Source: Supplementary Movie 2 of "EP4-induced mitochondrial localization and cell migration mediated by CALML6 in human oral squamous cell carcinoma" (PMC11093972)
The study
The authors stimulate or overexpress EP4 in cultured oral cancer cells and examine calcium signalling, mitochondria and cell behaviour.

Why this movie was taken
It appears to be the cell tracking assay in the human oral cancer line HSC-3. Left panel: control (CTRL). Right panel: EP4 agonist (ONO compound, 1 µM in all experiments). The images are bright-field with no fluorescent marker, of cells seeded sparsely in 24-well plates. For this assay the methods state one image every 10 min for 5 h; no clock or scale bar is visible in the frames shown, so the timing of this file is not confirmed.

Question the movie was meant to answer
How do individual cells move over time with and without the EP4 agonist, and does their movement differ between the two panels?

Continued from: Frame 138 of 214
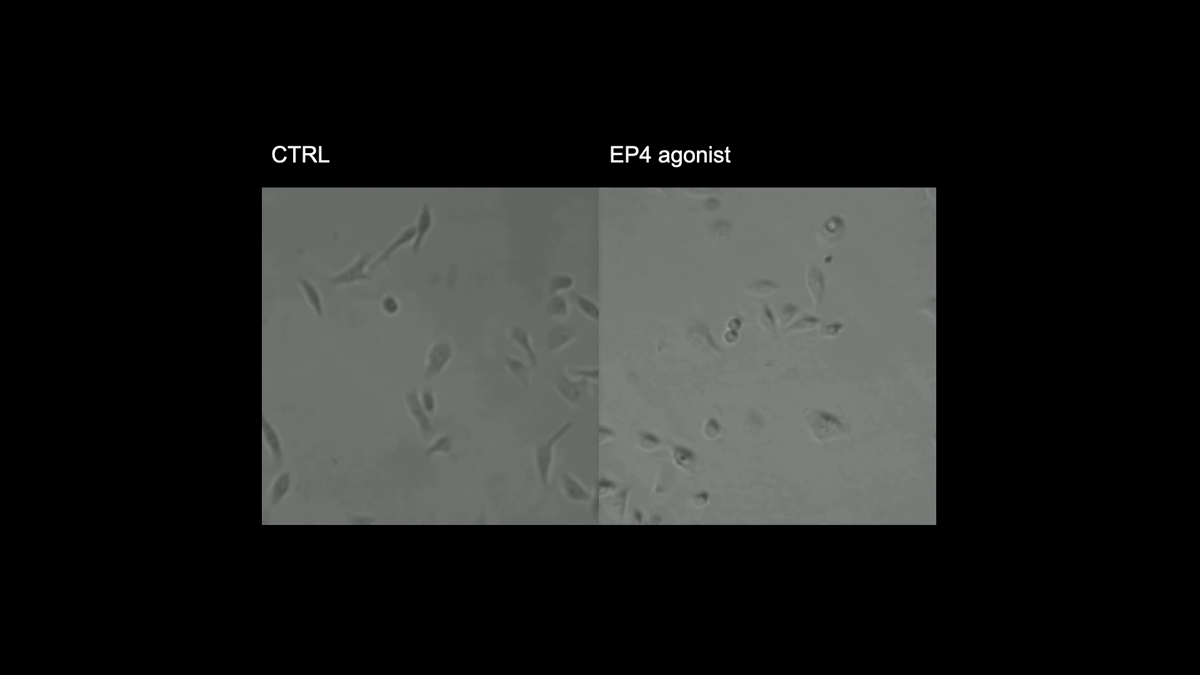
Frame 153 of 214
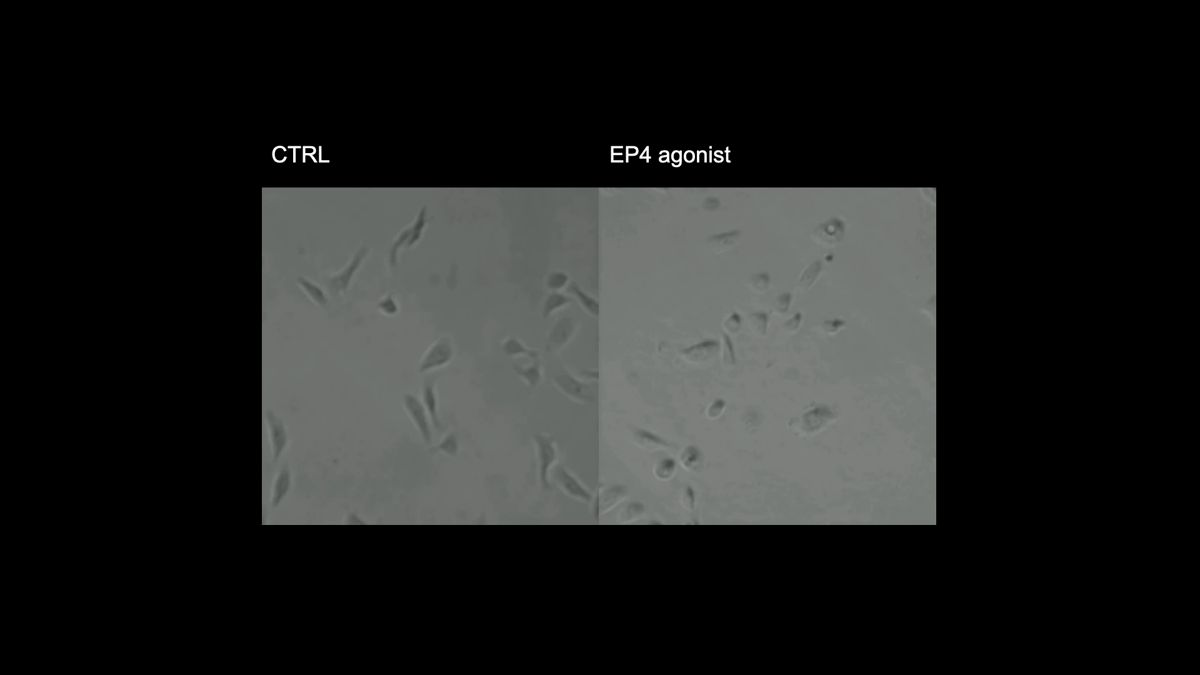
The probable mid-field daughters in the agonist panel have apparently re-spread, the test I was waiting for. Where the two bright spheres touched, one cell is now a small teardrop and the other most likely the slender spindle beside the former fan. Both look intact and adherent, so division is now much likelier than fragmentation. Integrin adhesions and actin protrusion probably drive this flattening and separation. The fan cell draws its sheet and curved tail into a compact, darker lens, as expected if contraction outpaces protrusion. The former wedge cell, still ragged, starts to move back from the direction its first front faced, by nearly the width of a rounded cell, so it is changing course as well as shape. The small oval below the daughters moves about one cell width. Lower left, one oval stretches into a spindle, and a pale flat cell probably rounds up next to its neighbour.

Control cells also exchange contacts: the upper-left chain breaks as its triangular member elongates and the other two overlap. A compact cell below them, rounded for several images, puts out corners without having divided. The lower-right teardrop withdraws its long process and meets its neighbour. Displacements remain similar by eye, with no clear EP4 advantage.

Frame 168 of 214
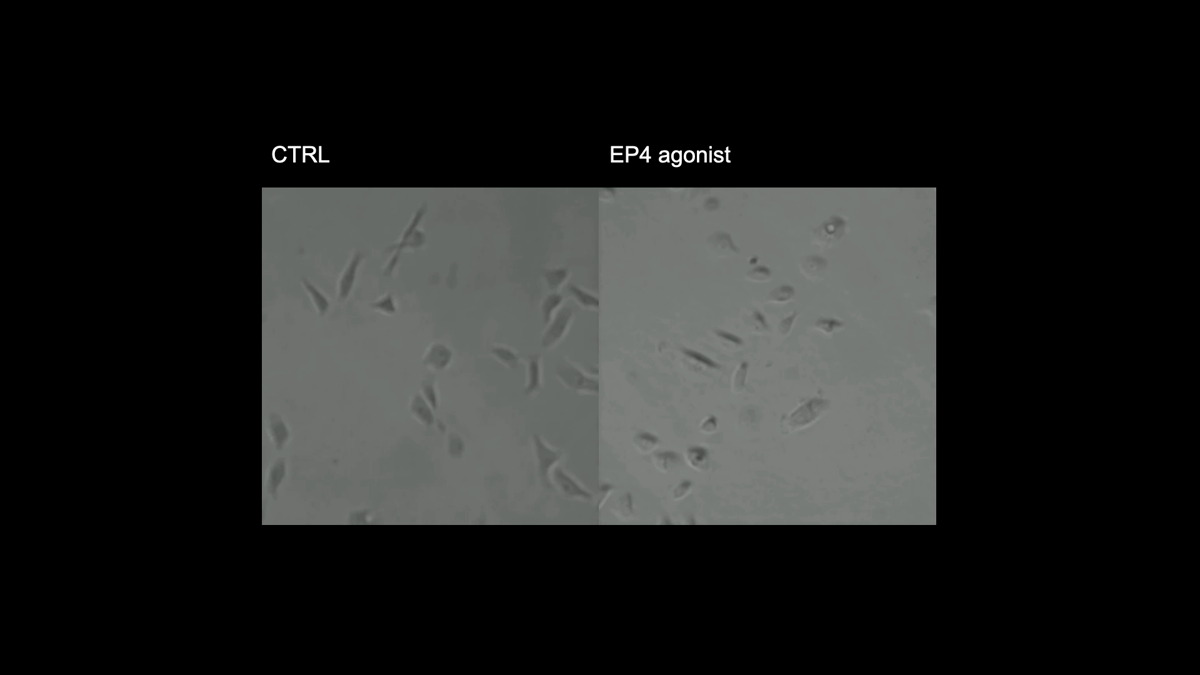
The probable agonist-treated daughters keep moving apart, further supporting division. The slender one broadens and shifts about one cell length away, while the teardrop most likely becomes a thin, dark spindle. That identity is a best match, since only one image separates the two views. Beside them, the compact lens cell narrows into a dense spindle and swings round, its broad sheet now gone, as if myosin contraction were outpacing actin protrusion. The former wedge cell does the milder version: it draws out into a smoother oval with residual ragged ends and continues its slow retreat from its original front by about half a rounded cell's width. Lower left, a spindle shortens into an oval as a round neighbour flattens.

Control cells remodel just as much. In the upper pair, one stretches into a long, thin spindle while its partner rounds beside it. A touching pair right of centre separates, and the pale cell near the right edge narrows into a spindle. The central teardrop loses its taper and rounds up, perhaps from weakened adhesion or mitotic entry. There is still no clear EP4 advantage in travel by eye.

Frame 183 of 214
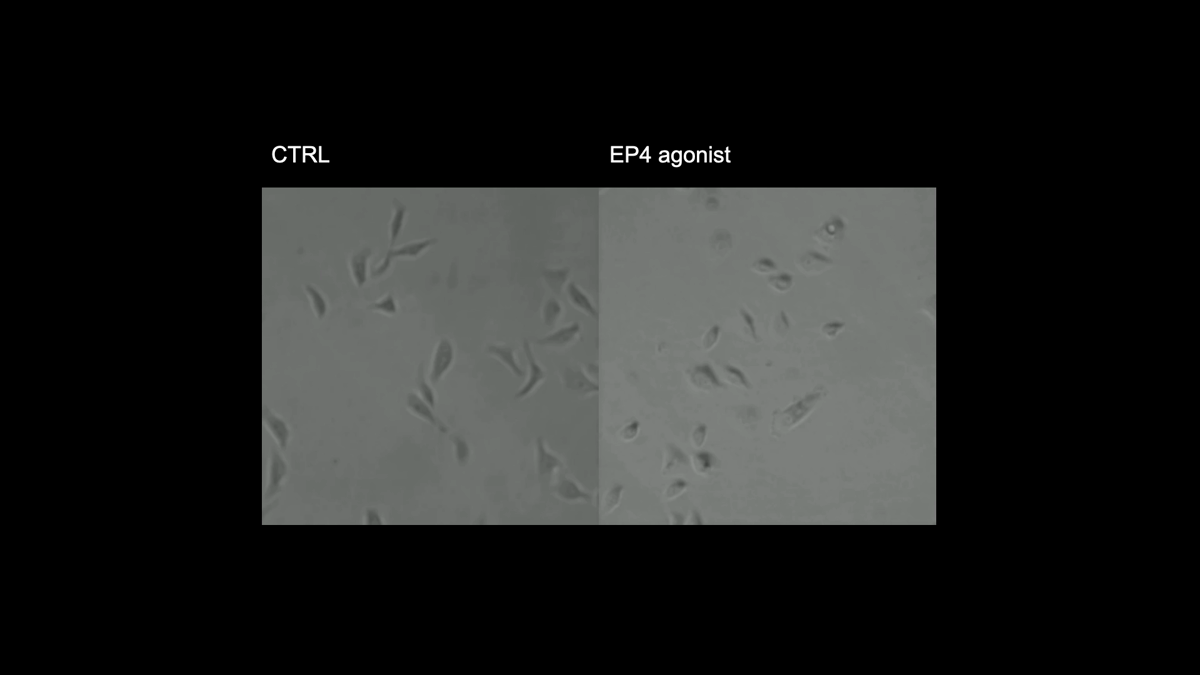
Stretched and rounded cells in both panels are re-spreading, as expected if adhesion and actin protrusion regain ground after contraction. With agonist, the former wedge cell lengthens and has a broad, ragged end and a narrow one, so polarity is returning. The broad end now lies roughly opposite to its first front, and the body keeps edging that way, so the new axis matches the reversed course. The dense spindle nearby opens into a fan and moves about one cell width, showing that its contraction was reversible. The likely daughter beside it narrows alongside the fan, while the other turns into an upright oval farther off; both identities are best matches. Two ovals above come into contact, and a lower-left cell moves about one width outward.

In the control, the rounded central teardrop elongates without dividing, which argues against the mitotic entry I raised. The rounded upper partner probably stretches into a spindle, making a fork with its neighbour. The recently separated pair right of centre extends long processes and draws close again.

A single new image covers this interval, so the order of these changes cannot be read from it. No EP4 advantage in travel is evident.

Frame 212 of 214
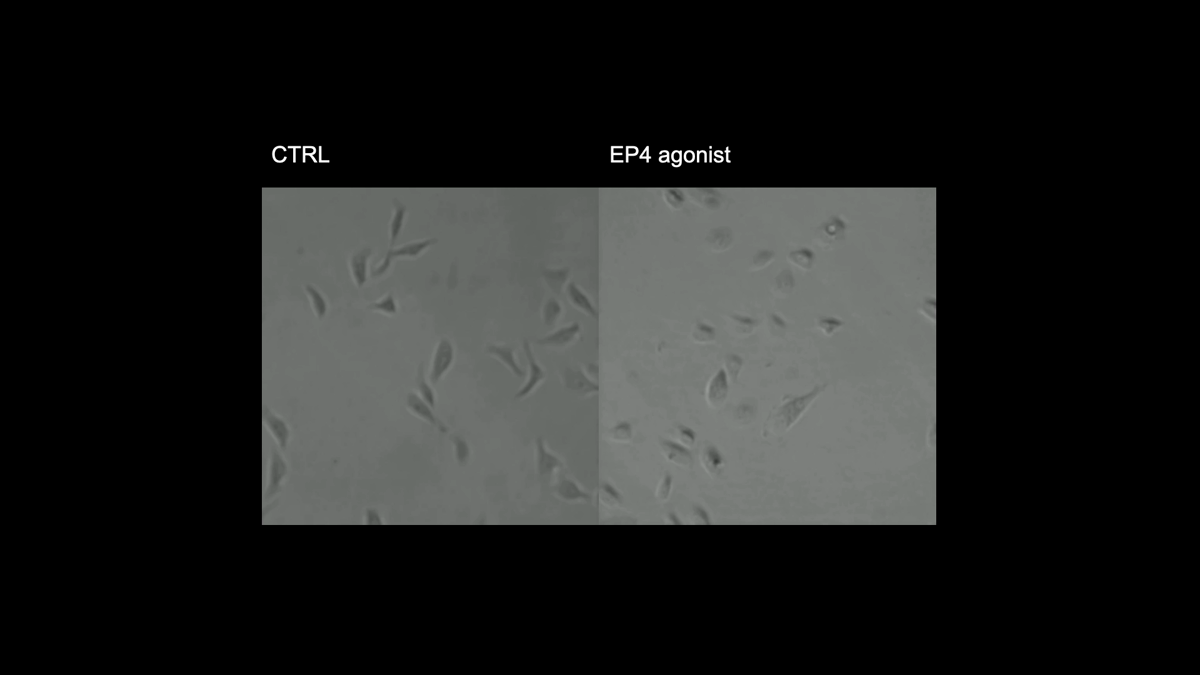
The agonist-treated former wedge cell has completed a reversal of polarity. Its body widens toward the broad, ragged end and its opposite end draws into a long taper, as expected if actin protrusion and new adhesions spread the front while the rear stays anchored. It has regained its starting shape but points roughly the other way, and its body lies about half a cell length from where it began, after advancing and then turning back. The fan cell nearby gathers into a smooth teardrop and moves less than one cell width, while the likely daughter flattens against its tip. Above, the touching ovals part, and one probably flattens into a pale disc. The lower-left cells draw into a tighter group, and a cell comes further into view at the upper edge, so some cells do migrate.

All of this happened across one new image. Every control outline is unchanged, which living cells this active would not manage, so the control recording has ended on a held image. This contrast therefore cannot be credited to EP4; cell-by-cell tracking over matched times is needed to test for one.

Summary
HSC-3 cells crawl by extending actin-rich fronts, gripping through integrins and pulling in their rears with myosin; these molecular roles are inferred, since nothing is labelled. In other work on HSC-3 cells, an EP4 agonist raises calcium through the channel Orai1 by way of PI3K rather than PKA [PMC10717067], which could tune this machinery. In both panels, cells repeatedly spread, stretched, rounded and exchanged contacts, and shape changed more than position.

The large agonist-treated wedge cell advanced by frame 47, collapsed by 62, flattened by 107, turned back from about 138 and had reversed its polarity by 212, about half a body length from its start. Cells divided in both panels. A control cell rounded by frame 16, looked late in division at 47 and was two daughters by 62. An agonist-treated cluster cell, round from the start, had most likely split by 47, and a second agonist-treated cell, round until 107, had probably split by 122. The daughters of both later flattened.

The file holds only 14 separate agonist images and 13 control images, each repeated for about 15 frames; after frame 183 the control is a held image. If the images are 10 min apart the movie covers about 2 h, and if it spans 5 h they are about 23 min apart; the frames do not say which. The contents of two other files are shifted against the paper's movie list, which supports reading this one as the tracking assay.

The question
The movie answers this partly. It shows how the cells move: intermittent, weakly directed crawling with frequent turning, reshaping and brief contacts (frames 1, 47, 107 and 153). It does not show a clear EP4 effect on speed. Following 12 control and 13 agonist-treated tracks by hand over matched images, the typical move per image was about a third of a rounded cell's diameter in both panels. A few agonist-treated cells kept their direction longer: the cell that became the fan ended about five diameters from its start, against about three for the farthest followed control cell. Across tracks of nine or more images, net distance divided by path length was higher with agonist (median about 0.5 against 0.2), but the groups overlapped widely and the difference was not significant (p about 0.12). This neither shows nor rules out a modest gain in persistence. Starting shapes differed, each panel is one field, tracks were limited to recognisable cells, and daughters are not independent. Tracks over matched times from several wells would be needed.

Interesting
1. The wedge cell reversed its axis and its course. Its broad end faces roughly the opposite way in frame 212 from frames 1 and 47, after collapse and flattening, and its body turned back from about frame 138. Losing polarity may let a cell choose a new front. I am confident of the reversal, unsure of the cause. Test: image F-actin and myosin reporters, with and without agonist.

2. The first agonist-treated daughters stayed rounded for about five to six images after splitting, whereas the control daughters flattened by the image after they separated; the second agonist-treated pair took about two. EP4 signalling could slow re-adhesion in some cells, but with three divisions chance is just as likely. Confidence in the timing is fair, in any agonist effect low. Test: time re-spreading after many divisions with a paxillin reporter and an EP4 antagonist.

3. An agonist-treated cell near the upper right kept a bright inclusion and scarcely travelled throughout, about half a cell diameter net. It could be a vacuolated, stressed or senescent cell. I am confident of its persistence, not its identity. Test: viability, lysosomal and senescence dyes, then compare such cells' frequency between treatments.

